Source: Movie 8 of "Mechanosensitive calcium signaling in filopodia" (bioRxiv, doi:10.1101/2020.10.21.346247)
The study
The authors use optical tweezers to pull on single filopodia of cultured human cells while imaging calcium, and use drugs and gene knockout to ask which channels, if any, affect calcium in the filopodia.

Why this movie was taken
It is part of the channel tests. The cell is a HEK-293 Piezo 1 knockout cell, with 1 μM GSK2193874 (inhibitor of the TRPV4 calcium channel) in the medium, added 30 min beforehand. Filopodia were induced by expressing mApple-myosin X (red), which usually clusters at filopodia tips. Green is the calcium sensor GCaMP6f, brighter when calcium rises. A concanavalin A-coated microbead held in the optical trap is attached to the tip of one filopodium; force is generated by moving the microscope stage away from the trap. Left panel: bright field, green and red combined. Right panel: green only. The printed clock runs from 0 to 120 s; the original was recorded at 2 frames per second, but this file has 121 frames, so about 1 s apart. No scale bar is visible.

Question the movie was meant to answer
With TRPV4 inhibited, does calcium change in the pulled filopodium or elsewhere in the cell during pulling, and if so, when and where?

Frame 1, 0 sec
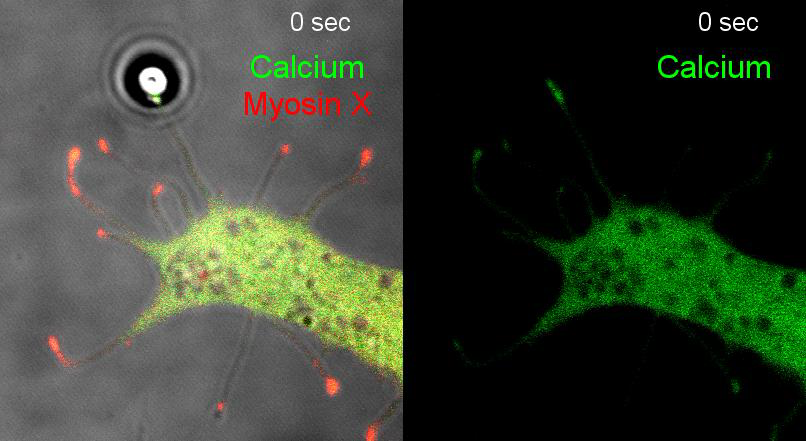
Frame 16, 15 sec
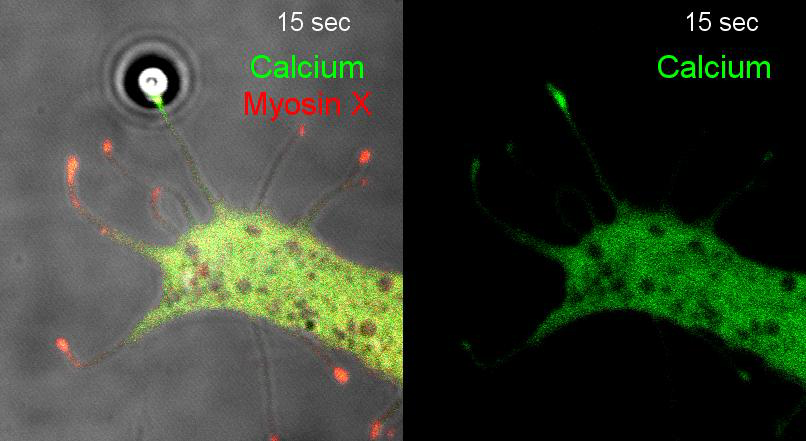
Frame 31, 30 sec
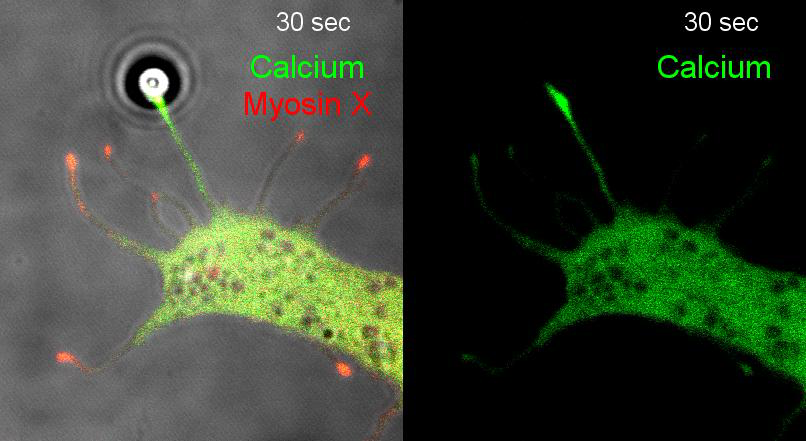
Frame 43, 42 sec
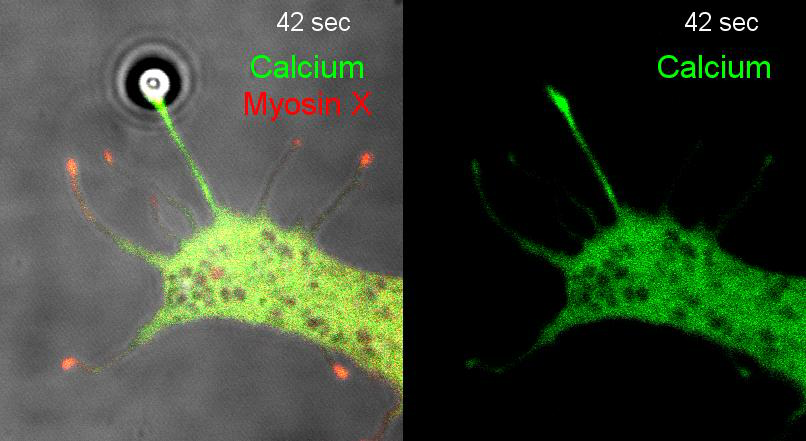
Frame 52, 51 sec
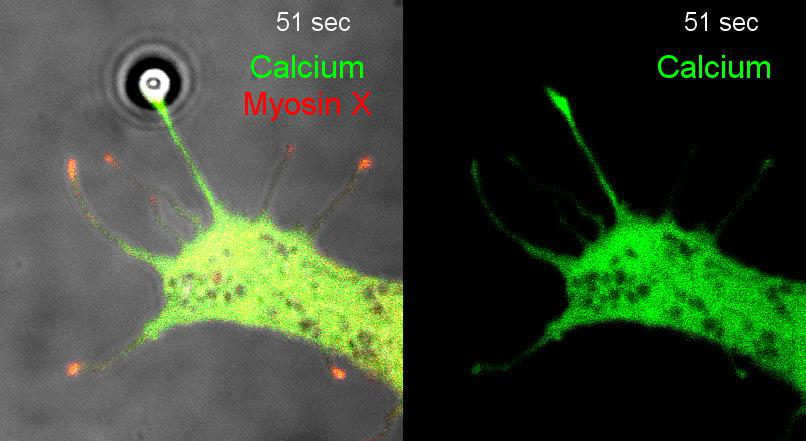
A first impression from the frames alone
Tip-first calcium rise in the loaded filopodium without Piezo1 and with TRPV4 inhibited. Seen: GCaMP6f rises at the held tip within about 15 s, then along the shaft to the base by 21-23 s, while free filopodia and the body do not follow. The bead is drawn steadily toward the cell with only a few percent lengthening, so the rise accompanies load more than stretch. Inference: a route other than Piezo1 or TRPV4 lets calcium in near the bead, or concanavalin A crosslinking of surface glycoproteins signals without force. A swelling tip that holds more sensor is still possible.

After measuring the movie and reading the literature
Calcium rises first at the pulled filopodium's tip
In one pulled filopodium of a cell lacking Piezo1 and treated with a TRPV4 blocker, the calcium sensor brightens first at the bead-held tip and about ten seconds later along the shaft, a kind of signal the authors already report.

What cannot be tested comes first. Movie 8 has no volume dye, no unpulled bead, no laser-only control and no force trace. Its red channel tracks green as it does in the body during a calcium rise, so it cannot stand in for volume. The cause of the rise is therefore inferred.

What is seen, in one filopodium, is clear. The bead-held tip brightens from 635 to about 1,590 by frame 14, dips, and reaches about 2,200 by frame 24. Mid-shaft and base stay low until about frame 19, then climb, with flashes at 25 and 27 s. The tip leads by about 10 s. Two free tips are flat, although the left free filopodium with its base gains up to 25% and the body 13%. The bead is drawn about 2 px and the filopodium lengthens about 3%.

I read most of this as calcium entering at the tip. The bump reverses and the flashes last about a second, which swelling or focus would hardly give. In calcium-free Movie 7 the tip maximum stays flat and the shaft dark. Against this, the lit tip widens in Movie 8, it was already bright in frame 1, and the Movie 7 tip sum drifts up with red, so added volume may contribute.

In the other calcium-containing movies the tip is clearly first in 2 of 4: wild-type with fibronectin (2B) and thapsigargin (6). Movie 4 has mostly simultaneous bursts, and Movie 9 a tip rise almost without shaft.

Contact with concanavalin A is a weak rival, since unpulled beads give smaller shaft signals (Fig 5), but that comparison leaves out the tip and this drug. Laser heating or a leak remains open, because the described no-force protocol turned the trap off.

The paper already contains the finding: 12 of 12 signals with this drug, this movie cited, tip-to-body spread as a general trend, and Fig 5 column 11. The nearest other paper opened places L-type calcium entry at filopodia tips without pulling (PMC5146291). What remains new is a lead time in one filopodium.

One lead is weaker still. In the single amlodipine movie opened, the tip more than doubles within 3 frames while the shaft stays nearly dark, and Fig 5 omits tips. But the second amlodipine cell in Fig 4 signals along the whole shaft. Tip-inclusive quantification of all amlodipine filopodia would decide it.

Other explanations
1. Tip swelling or sensor accumulation as the main cause (0.13). For: lit wedge widens, red (R-B) rises 176 to 575, Movie 7 tip sum also rises somewhat. Against: tip red-vs-right-green slope (0.28) matches the body during its own calcium rise (0.27), so bleed-through can account for most red; the dip and flashes reverse too fast. A minor contribution is likely not excluded.

2. Tip moving into focus (0.05). For: bead bright-field pattern drifts steadily over 0-60 s. Against: the signal bumps, dips and plateaus; authors describe z correction.

3. Concanavalin A crosslinking without force (0.12). For: Fig 5 column 8 (ConA, no force, n=10) is not zero. Against: lower than pulled column 7 (); fibronectin and ConA pulled groups do not differ (5 vs 7, n.s.). Those columns are shaft-only and without the TRPV4 drug, so they do not test the tip in this condition.

4. Trap-laser heating or local membrane leak (0.12). For: the described no-force protocol turned the trap off, so laser and load are confounded. Against: oscillations continue after the trap is off. Movie 7 shows only that outside calcium is needed and does not exclude a leak.

5. Display or frame artefact (0.02). Free-tip maxima in the same frames are flat.

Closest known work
Nearest, opened: the source preprint 10.1101/2020.10.21.346247. Same movie, same drug, same conclusion (signal without Piezo1 or TRPV4, general tip-to-body trend). Left as new: only the roughly 10 s lead measured in one filopodium.

PMC5146291, Nat Commun 2016 (opened): calcium entry by L-type channels at tips of Myo10 filopodia, CACNA1D at tips, calpain downstream. Same: tip calcium. Different: no pulling in the passages read, cancer cells, integrin/Src route.

PMC9414478, 2022 (opened in part): store-operated calcium, TRPC1 and PLC at filopodia tips; no pulling in the passages read.

PMC6689027, Nat Commun 2019 (abstract only): same pulling assay on myosin X filopodia; abstract does not mention calcium.

PMC4337650, eLife 2015 (abstract only): tweezers-evoked calcium in stem cells, not filopodia.

PMC9719557, Nat Commun 2022 (abstract only): Piezo1 depleted from filopodia, in line with it being dispensable.

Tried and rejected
Red (R-B) as a volume control: bleed-through, not usable. Front speed inside the shaft of Movie 8: not resolved at 1 frame/s. First Movie 9 window missed the tip, corrected. Phase correlation on the cell interior for stage motion replaced by edge tracking. Force in pN for Movie 8: not computed, no scale bar or trap-centre reference. My earlier count 'tip leads or is selectively bright in 4 of 4' was too broad and is narrowed to 2 of 4 tip-first. Searches on ConA beads and tethers found nothing closer.

